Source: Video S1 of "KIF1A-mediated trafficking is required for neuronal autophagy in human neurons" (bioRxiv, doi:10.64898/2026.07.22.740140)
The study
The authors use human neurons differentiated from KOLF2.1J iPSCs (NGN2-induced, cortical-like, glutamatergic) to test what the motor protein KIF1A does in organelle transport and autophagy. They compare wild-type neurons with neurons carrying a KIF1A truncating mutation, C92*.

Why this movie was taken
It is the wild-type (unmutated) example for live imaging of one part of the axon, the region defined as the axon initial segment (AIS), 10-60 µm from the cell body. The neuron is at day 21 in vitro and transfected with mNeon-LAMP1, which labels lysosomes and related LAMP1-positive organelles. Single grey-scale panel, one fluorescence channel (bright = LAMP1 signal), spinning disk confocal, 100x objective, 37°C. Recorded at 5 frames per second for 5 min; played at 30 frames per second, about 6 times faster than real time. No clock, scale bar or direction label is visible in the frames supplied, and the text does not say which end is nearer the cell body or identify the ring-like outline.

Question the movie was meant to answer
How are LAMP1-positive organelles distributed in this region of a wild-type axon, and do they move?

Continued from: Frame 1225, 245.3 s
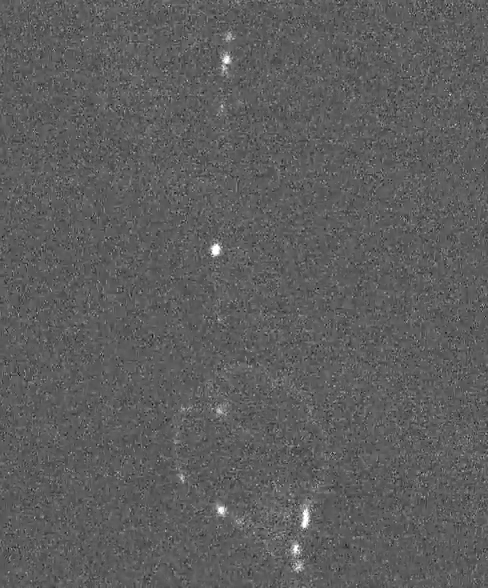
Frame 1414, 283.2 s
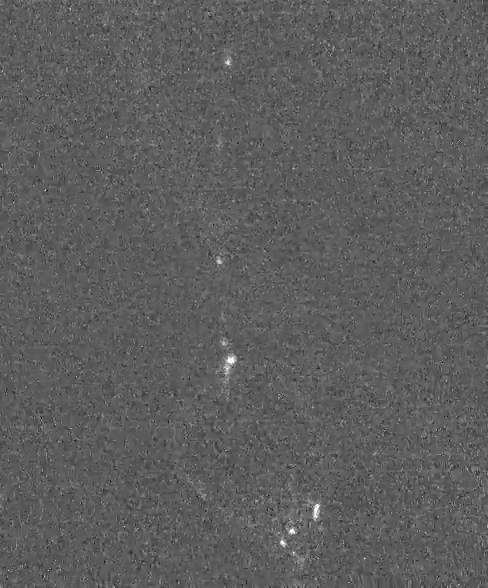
LAMP1 organelles cross in opposite directions through the initial segment, and one is then followed all the way to the soma. From 248.3 s an organelle leaves the exit and reaches 18 µm by 257.9 s, averaging 2 µm/s at the assumed scale, while another that had waited at 8 µm runs out ahead of it to about 16 µm by 252.5 s. Over the same seconds, organelles from the outer axon move from 19 µm to about 8 µm by 257.3 s, and a small one runs in to the exit by 257.9 s. The opposing streams overlap about 14-16 µm out and separate again, so the axon carries kinesin- and dynein-type traffic side by side. The inbound group becomes a changing row about 6-8 µm out, while the 3 µm site carries only faint signal. This weakens my case for one fixed obstacle there: shifting tethers or crowding fit better.

A compact organelle waits about 18 µm out until 265.7 s, moves inward to 12 µm by 273.5 s, drops to 7.5 µm at about 3 µm/s, waits again, and reaches the exit at 283.2 s. As it runs in, fainter carriers pass it outward and settle near 20 µm. An exit occupant present at 270.5 s is gone by 272.3 s.

In the soma, bright perinuclear organelles regroup repeatedly, become sparse at 277.0 s, then reappear as a rod and two puncta. Transport or focus could explain this.

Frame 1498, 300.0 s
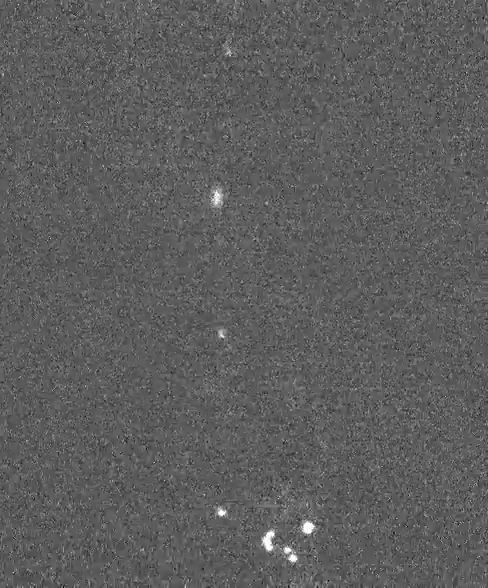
The axon ends the recording by receiving a large LAMP1 organelle from the soma, so bulky cargo is not confined to soma-directed traffic. A bright body lies about 2 µm inside the soma outline beside the exit at 292.8-293.4 s, probably after moving along the rim, where a streak is seen at 291.6 s. It leaves the exit at 294.0 s, reaches 4.5 µm by 295.2 s at about 3 µm/s on the assumed scale, slows to about 2 µm/s, and stops about 11 µm out from 298.2 s, slipping back slightly. That fits kinesin transport meeting resistance at the start of the AIS. Small puncta 5-7 µm out at 294.6 s stay ahead of it at first, one reaching 9 µm at 295.8 s, and probably move on or overlap it.

The bright organelle that had reached the exit shifts about 1 µm inside the outline by 284.4 s and dissolves into diffuse, fading signal by 286.0 s, consistent with delivery into the soma, though loss of focus could contribute. An organelle about 19.5 µm out stays parked throughout.

In the soma, perinuclear organelles tighten by 294.4 s and spread by 297.2 s, though focus may contribute. Overall, this wild-type axon combines sparse, clustered LAMP1 organelles with bidirectional, stop-and-go transport.

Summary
LAMP1 organelles in this wild-type proximal axon travel by stop-and-go transport in both directions, with frequent waiting near the probable soma. The axon begins with a sparse, uneven population (0.0 s). Organelles first run outward at 2-4 µm/s, assuming a 10 µm soma (1-10 s), then traffic becomes mixed. Several outward runs start at or near the exit and continue into the AIS (27-36, 119-126 and 248-258 s, averaging 2-3 µm/s). Large organelles also come in from the distal axon and reach the soma's edge (127-159, 178-192, 203-219 and 266-284 s), pausing on the way. Some organelles wait for many seconds: one stays about 14 µm out for over 20 s while others pass it both ways (84-90 s), and has left by 99.2 s, so such holds are reversible. One elongated carrier shuttles to and fro near the exit (95-108 s). A bulky organelle leaves the soma at the end (294-300 s). Kinesins and dynein, opposed by crowding or tethers, would explain this behaviour. Perinuclear organelles cluster and disperse throughout, though focus may contribute. The soma outline fades strongly by 300.0 s, so late loss of dim organelles may reflect bleaching or focus.

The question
The movie answers this largely for one axon. Motility is clear: LAMP1 organelles move both ways, pause, reverse and pass one another. Distribution is sparse, uneven and changing: separate puncta at 0.0 s, clusters with empty gaps at 63.7 s, a row with a rod at 169.5 s, and few spots at 300.0 s. However, much of the waiting lies within 10 µm of the probable soma, before the defined AIS. Only roughly 10-23 µm of that region is visible, at the assumed scale, though organelles cross it both ways. The dark-centred ring, perinuclear patch and opposite thick process make the soma, and so the direction, secure enough; absolute speeds still rest on the assumed scale. One wild-type axon cannot show KIF1A's contribution or organelle acidity.

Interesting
1. LAMP1 organelles repeatedly queue 3-8 µm from the exit, before the AIS, yet some cross without stopping (119-126 s). This could be a cargo-selection zone or simple crowding. In rat neurons a pre-axonal region governs lysosome fission and axon entry [PMC8302662]. Recurrence is clear, but the site shifts and a parked punctum is passed (177-219 s), so a fixed block is doubtful. Test: label ankyrin-G, ER, actin and microtubules live, map pause sites across many axons, then acutely disrupt actin.

2. Opposing organelles overlap and separate again (84-90, 155-156 and 250-256 s), suggesting passing or brief contact rather than stable fusion. Confidence is moderate, because identities can swap and content exchange is invisible. Test: photoconvert single organelles, with a luminal dye and super-resolution imaging.

3. Bulky bodies and rods stall, reverse and restart, including one body that waits near 19 and 15 µm before reaching the exit (127-159 s) and a rod that stretches out from the exit, waits and returns (151-174 s). Size-dependent drag, opposing motors or chained autolysosomes could explain this. The stalling is clear; composition and cause are uncertain. Test: co-image LC3 and an acidity or cathepsin probe, relate size to pausing, and acutely inhibit dynein or deplete KIF1A.

